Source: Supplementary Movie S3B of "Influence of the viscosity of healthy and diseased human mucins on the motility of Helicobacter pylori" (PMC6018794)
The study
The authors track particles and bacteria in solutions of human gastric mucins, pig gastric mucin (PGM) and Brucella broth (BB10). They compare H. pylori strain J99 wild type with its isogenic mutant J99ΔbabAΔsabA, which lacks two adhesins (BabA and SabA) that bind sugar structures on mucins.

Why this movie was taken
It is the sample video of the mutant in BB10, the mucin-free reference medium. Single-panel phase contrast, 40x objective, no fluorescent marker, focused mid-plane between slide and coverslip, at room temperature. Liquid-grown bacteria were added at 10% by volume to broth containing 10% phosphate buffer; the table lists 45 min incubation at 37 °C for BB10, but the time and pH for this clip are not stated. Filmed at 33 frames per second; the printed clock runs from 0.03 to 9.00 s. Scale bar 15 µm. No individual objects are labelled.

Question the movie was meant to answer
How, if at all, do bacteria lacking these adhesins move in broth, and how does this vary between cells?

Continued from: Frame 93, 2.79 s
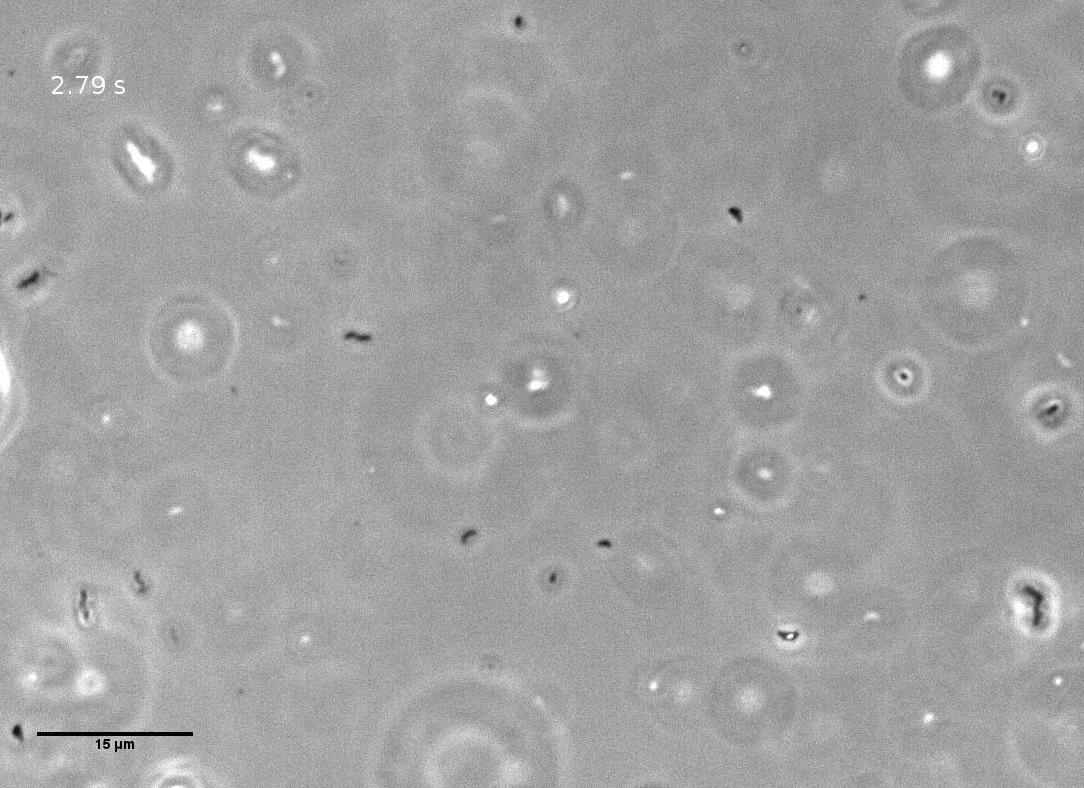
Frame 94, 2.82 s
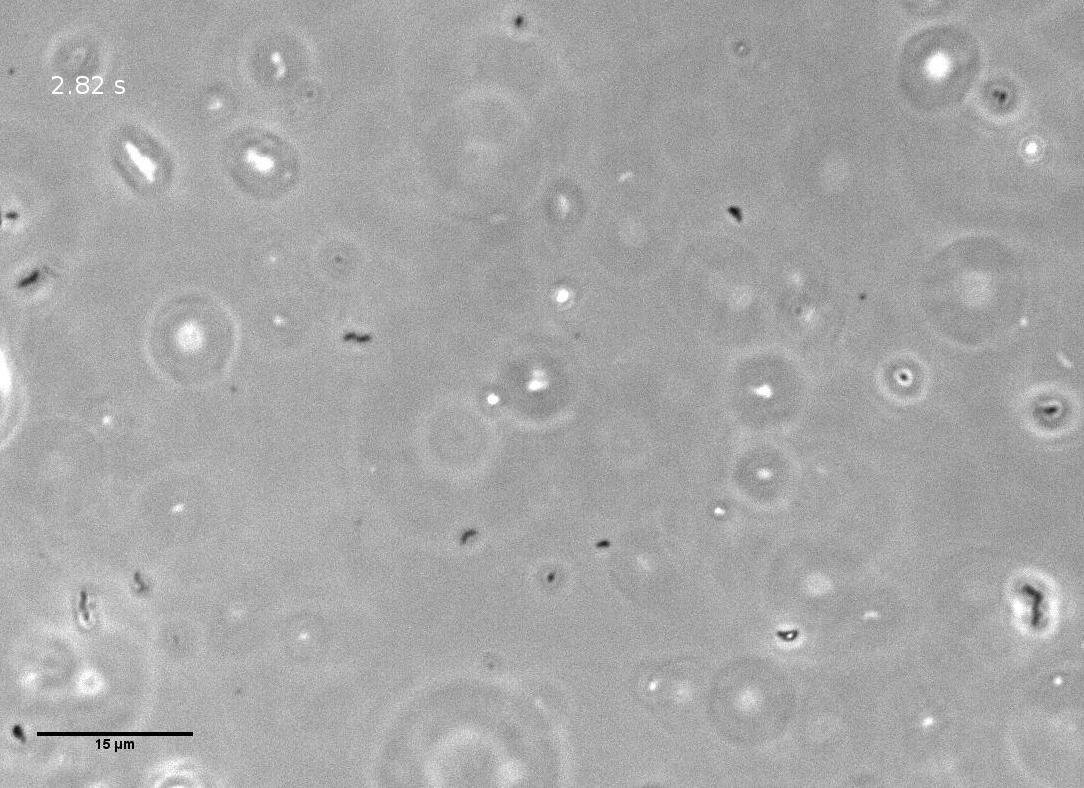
The swimming mutants keep their motors engaged, with no reversal or stop visible in this 0.03 s. The fast, deep cell reaches the far side of its stationary neighbour's image, moving about 0.6 µm, near its earlier 22 µm/s. Its image shortens from elongated to nearly round, so it is probably tilting end-on as its body wobbles. With the two cells probably at different depths, their overlap need not mean contact. The cell descending left of the clump advances about 0.3 µm, in line with its slower pace. The slender rod on the left blurs further while still moving down the field.

Near the right edge, the ringed dark rod swings by roughly 20° without measurable travel. Body wobble in a slow swimmer or Brownian rotation could explain this, and one step cannot separate them. The clump and the wavy rod stay put.

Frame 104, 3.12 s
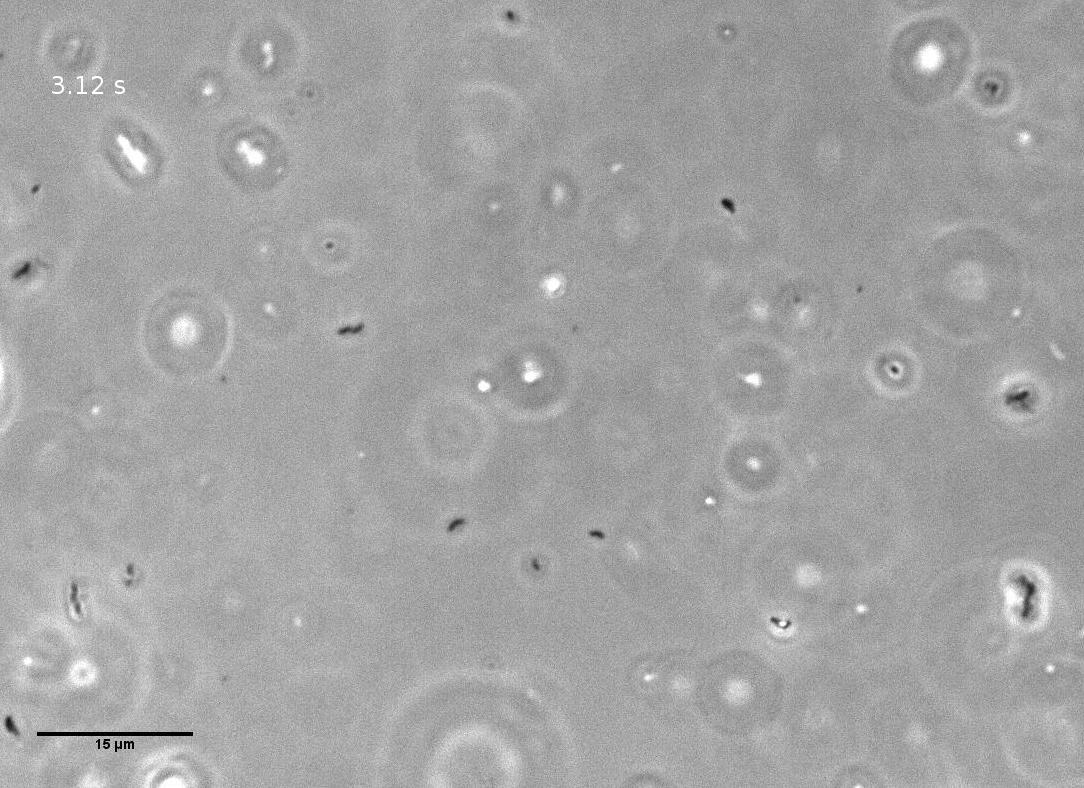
The adhesin mutants' motors keep driving separate courses, and a doubtful cell now proves to be moving actively. The ringed dark rod near the right edge travels leftward at about 6 µm/s after subtracting shared drift, so I was wrong to leave Brownian rotation as an explanation for it. Its outline passes through bent and three-pointed forms while it advances, suggesting a strongly curved body or an undivided pair rolling as its flagella turn. Extra drag from such a body could explain its slowness.

Two other swimmers, a dark one emerging from the left edge and a pale one above the left cluster, run nearly parallel up and to the right at roughly 13 µm/s. The pale one fades from focus, as does the slower cell descending left of the clump. I see no clear reversal.

Non-swimmers and clump together shift about 1.2 µm up and leftward, faster than before. Similar displacement at different depths suggests stage movement or bulk flow, and both parallel swimmers cut across it.

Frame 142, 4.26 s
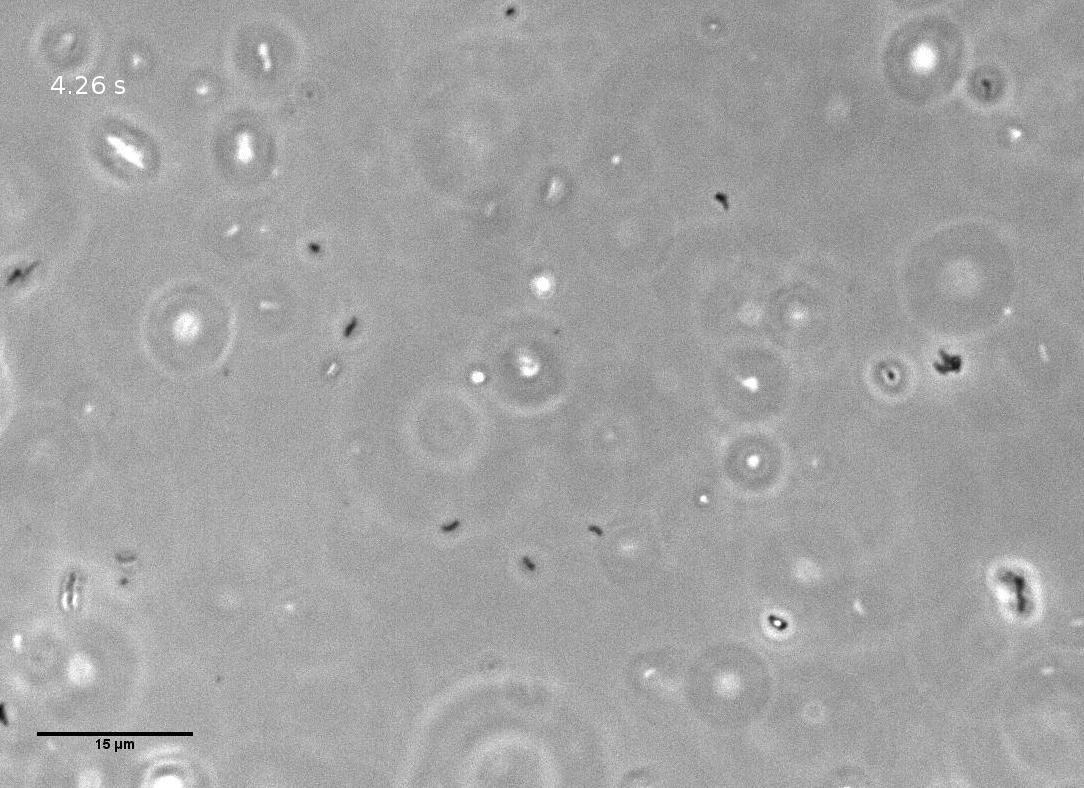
The mutants' motors show three states here: sustained runs, a reversal and a stop. A pale, out-of-focus cell beside the small pair above the centre moves down and to the right at about 9 µm/s, reverses at 3.48 s, and goes back about 3 µm at roughly 11. By about 3.8 s it stops, and afterwards only drifts with its neighbours. Its ringed image also stops changing, so it is probably not just swimming along the line of sight. A swimmer can therefore become a non-swimmer within half a second.

The ringed body from the right edge travels another 7 µm or so up and leftward at about 6 µm/s, after subtracting drift, and sharpens as it enters focus. Its outline passes through triangular and many-pronged forms, so I now favour a small group of attached cells over my earlier single curved cell or pair, with one or a few members supplying thrust against the extra drag. If so, they can stay together without BabA or SabA. In other work, clumping in liquid culture needs the outer-membrane proteins AlpA and AlpB, and mutants lacking *babA* or *sabA* clump normally (PMC13393416).

The pale swimmer above the left cluster probably returns to focus, running about 14 µm up and to the right at roughly 14 µm/s with only a slight curve. It nears the wavy rod, which swings with little travel, as Brownian rotation could produce. The large clump only drifts.

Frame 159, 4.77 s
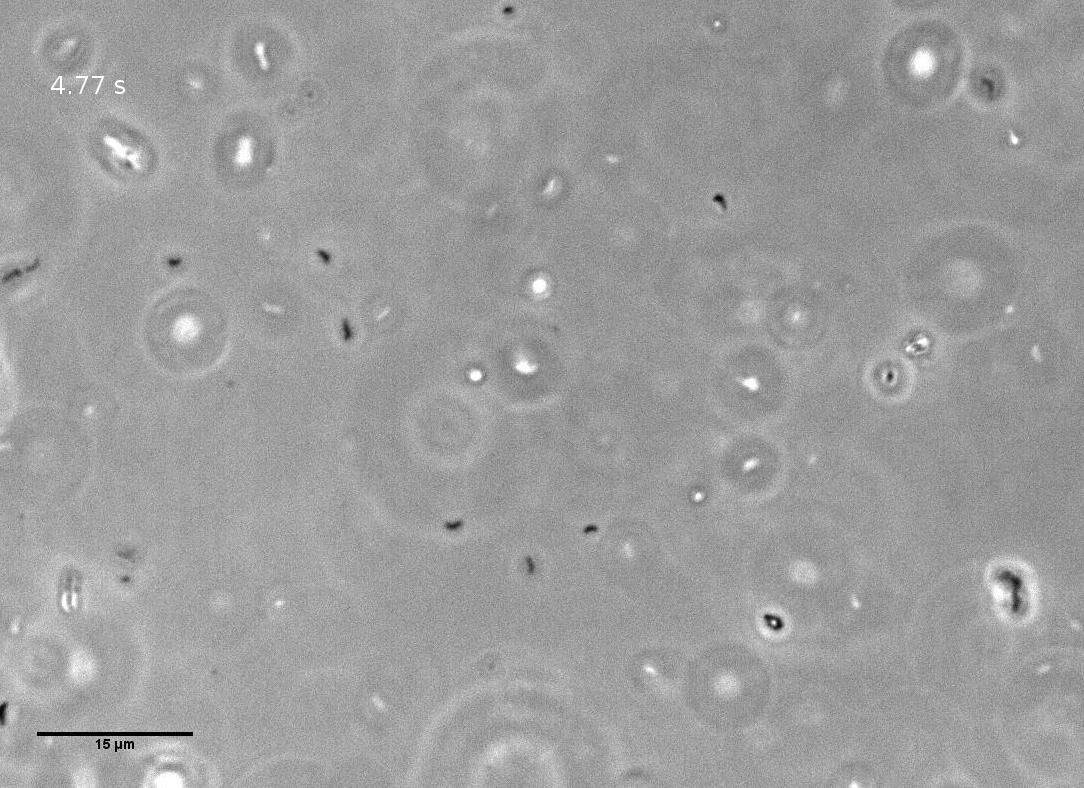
The adhesin mutant's propulsion continues through several near encounters without visible capture. The pale swimmer, at about 14 µm/s, passes the wavy rod and carries on up and to the right; the wavy rod hardly moves, so they probably crossed at different depths. A second pale cell at upper left travels 6 µm down and leftward, roughly 12 µm/s, turning dark as it enters focus. A third, probably the small bright cell above the elongated bright body, swims down at about 17 µm/s until their images overlap, giving the body its branched outline; one frame cannot separate contact from crossing. I see no clear reversal.

The multi-armed group still moves at about 6 µm/s, while its compact outline opens into an arc and then breaks into bright pieces. Tumbling plus a change of depth fits this better than disassembly, because no member swims away. It is nearing a stationary ringed cell. Non-swimmers and the large clump drift left by only about 0.3 µm, so drift cannot explain these runs.

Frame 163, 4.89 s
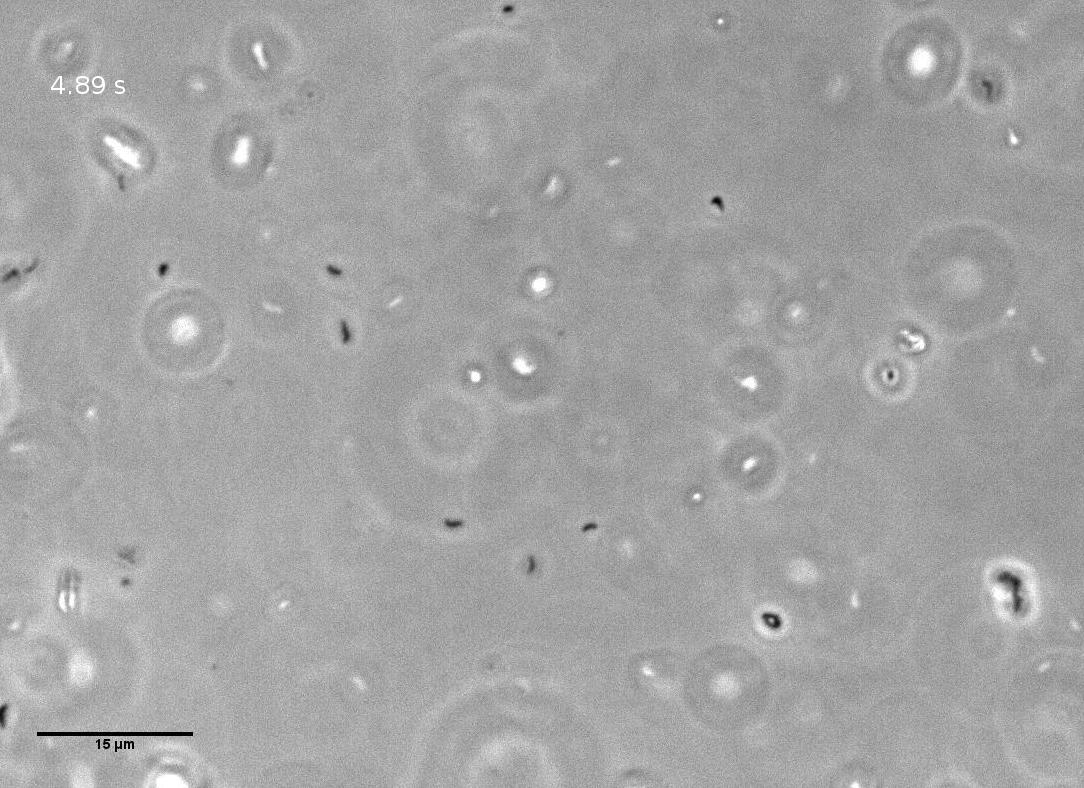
The doubtful encounter at upper left resolves as a pass without capture. The swimmer overlapping the elongated bright body emerges on the far side as a faint dark rod, still heading down at roughly 15 µm/s, while the body loses its branched outline and stays put. A crossing at a different depth is likeliest, though a brief, non-binding touch is possible.

Two dark rods near focus show body wobble well. The one moving down and leftward makes about 10 µm/s, the one moving down and to the right about 12, and each projected axis rocks back and forth between steps while the cell keeps its course. That fits a curved body counter-rotating against its flagella, too quickly for this frame rate to give a reliable rotation rate.

A pale cell at lower left runs up and leftward at about 21 µm/s, and the multi-armed group keeps tumbling forward at about 6. I see no clear reversal, and non-swimmers barely drift.

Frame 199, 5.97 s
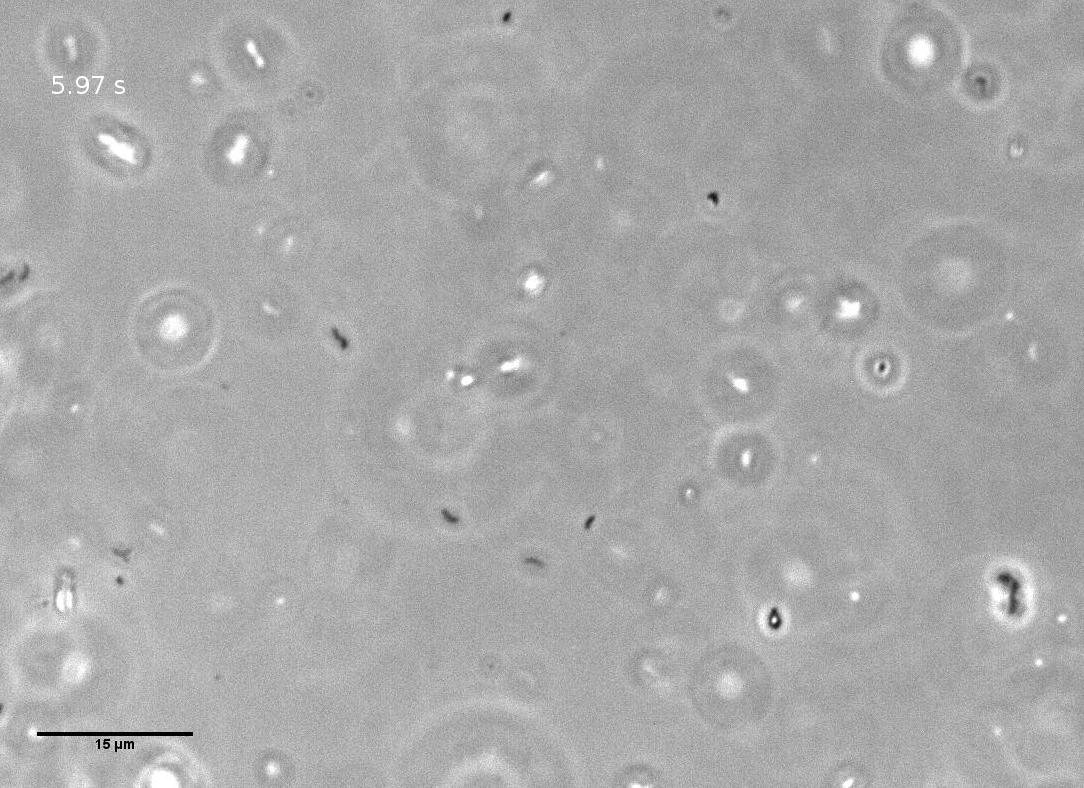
The multi-armed group keeps swimming as one unit, so some mutant cells stay joined while at least one member supplies thrust. It makes about 5-6 µm/s, passes beside the stationary ringed cell without being held, and turns from an open, patchy outline into a bright, pronged one as it tumbles and changes depth. No member leaves, which again argues against disassembly.

Single cells swim faster. The dark rod heading down and to the right probably runs about 15 µm at 14 µm/s, passing the wavy rod, fading from focus, then reappearing bright beside a small stationary cell; whether they touch is unclear. A pale cell low in the field moves rightward at a similar speed, curving gently upward over almost a second, perhaps through uneven flagellar thrust or rotational diffusion. I see no clear reversal.

Two dark non-swimmers low in the centre turn by roughly 40° and 80° without travelling, plausible for Brownian rotation of 2 µm rods. Most other non-swimmers drift by 1 µm or less.

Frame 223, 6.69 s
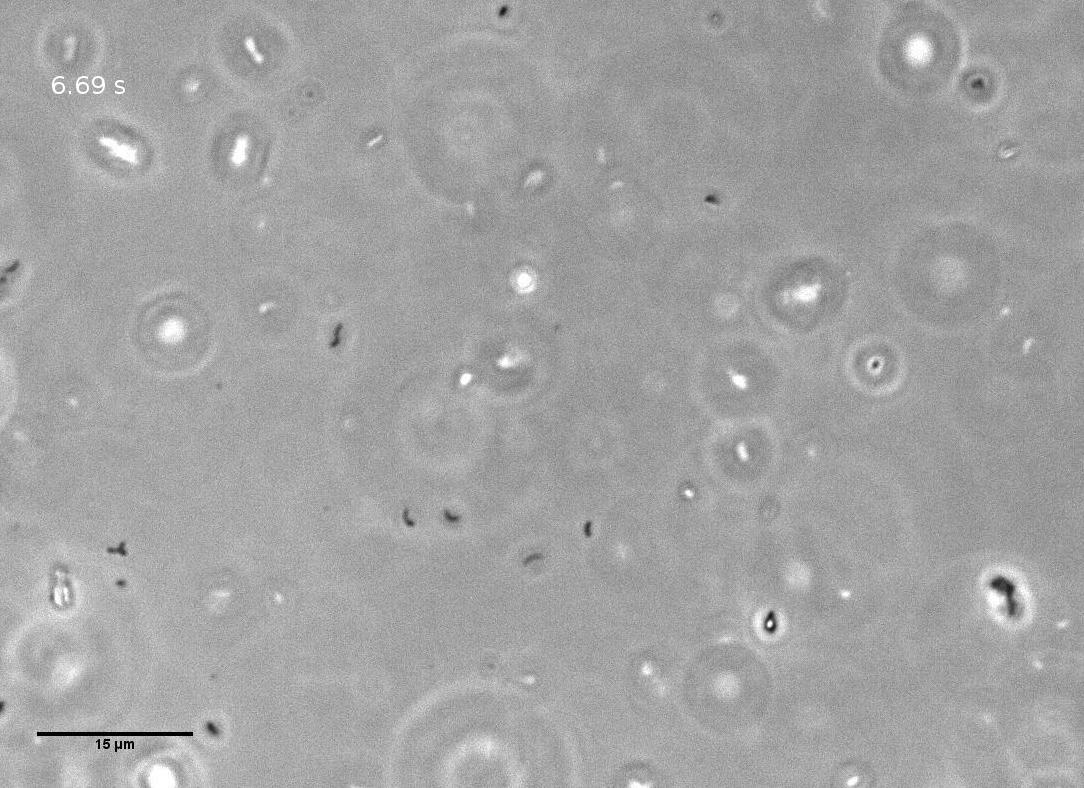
The adhesin mutants' motors stay engaged throughout this 0.7 s: I can follow four single swimmers on steady courses, at about 10, 12, 18 and 19 µm/s, with no reversal. The fastest is probably the pale cell that was curving gently upward before. It now runs almost straight for some 13 µm up and to the right, its axis rocking by tens of degrees between steps, as a body counter-rotating against its flagella would. The 12 µm/s cell swims down from out of focus and appears as a dark, curved rod about 4 µm from a similar rod that stays put, so body shape alone does not separate swimmers from non-swimmers.

The multi-armed group still makes about 6 µm/s as one unit. It blurs and its halo widens as it changes depth, and its image now covers a stationary pale cell; contact is unproven. A dark three-armed body at lower left only turns in place, so joined cells do not always swim. Shared drift is about 0.4 µm.

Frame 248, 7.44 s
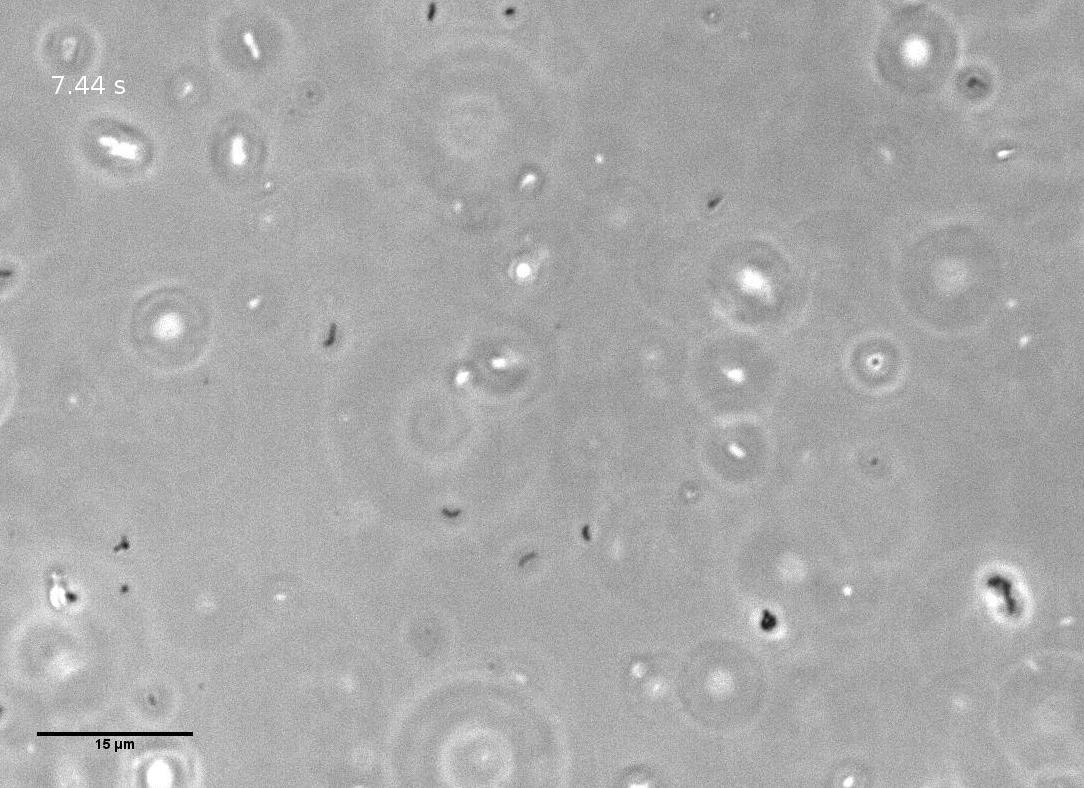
The adhesin mutants' motors stay engaged for the full 0.75 s in at least four single cells, while a fifth reverses. The reversing cell, pale and slightly out of focus, moves at about 11 µm/s behind the small dark body low in the field, emerges on its far side, turns within about 0.1 s at 7.32 s, and heads back behind the body. Its run before the turn lasts over a second.

The curved rod beside a similar stationary one continues down for about 11 µm at 15 µm/s and fades out of focus. Another, the earlier 18 µm/s swimmer, travels some 14 µm upward at the same speed, darkening as it enters focus; its path bends slightly, perhaps through uneven thrust or rotational diffusion. A third crosses leftward at about 17-19 µm/s, passing a bright stationary cell without capture. The cell that had curved upward earlier now runs right of centre at about 14, turning from ringed to dark to ringed as it traverses the focal plane.

The multi-armed group still tumbles forward as one unit at about 6 µm/s, and its halo reaches another pale cell, the swimmer that stopped near 3.8 s, without evidence of contact. The dark three-armed body only turns. Non-swimmers drift by roughly half a micrometre, so flow cannot explain these runs.

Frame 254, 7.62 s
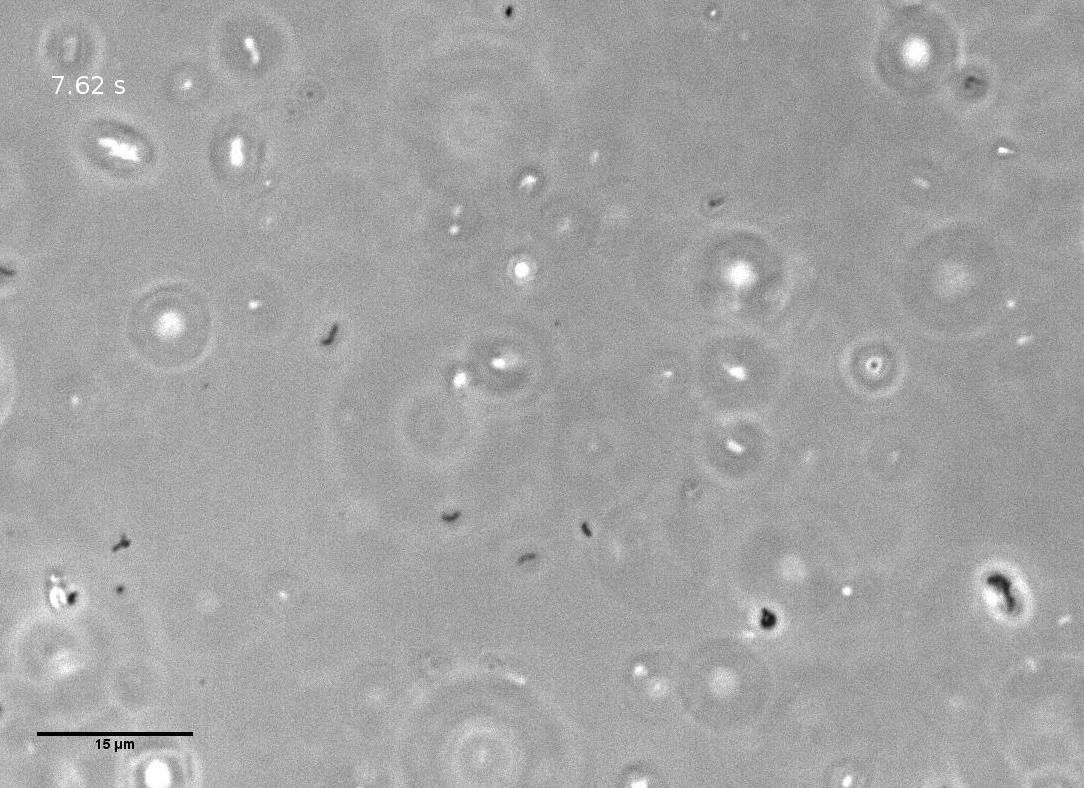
The adhesin mutants keep their flagellar motors engaged, and several swimmers again pass close to non-swimmers without being held. A pale cell whose image overlapped the small bright ringed cell above the centre emerges and runs about 3.6 µm up and to the right, at 20 µm/s or more, while the ringed cell stays put; different depths are likeliest, though a brief touch is possible. Its line and pace match a faint deep cell that entered at the bottom edge near 4.9 s, so this is probably one run of about 2.7 s at some 23 µm/s. Another pale cell at upper right descends obliquely at about 23 µm/s. The cell running right of centre slows slightly in projection, to about 12, and turns from dark to pale, so tilt or depth change may explain the difference. The upward dark swimmer leaves the field. I see no new reversal.

The multi-armed group advances as one unit at roughly 6-8 µm/s. The lobe that seems to shift round its bright centre is the stationary pale cell it is passing over: the lobe keeps its place among the non-swimmers while the centre moves on, so it is not a tumbling arm. The curved dark non-swimmers only tilt or change outline in place, and the large clump holds still.

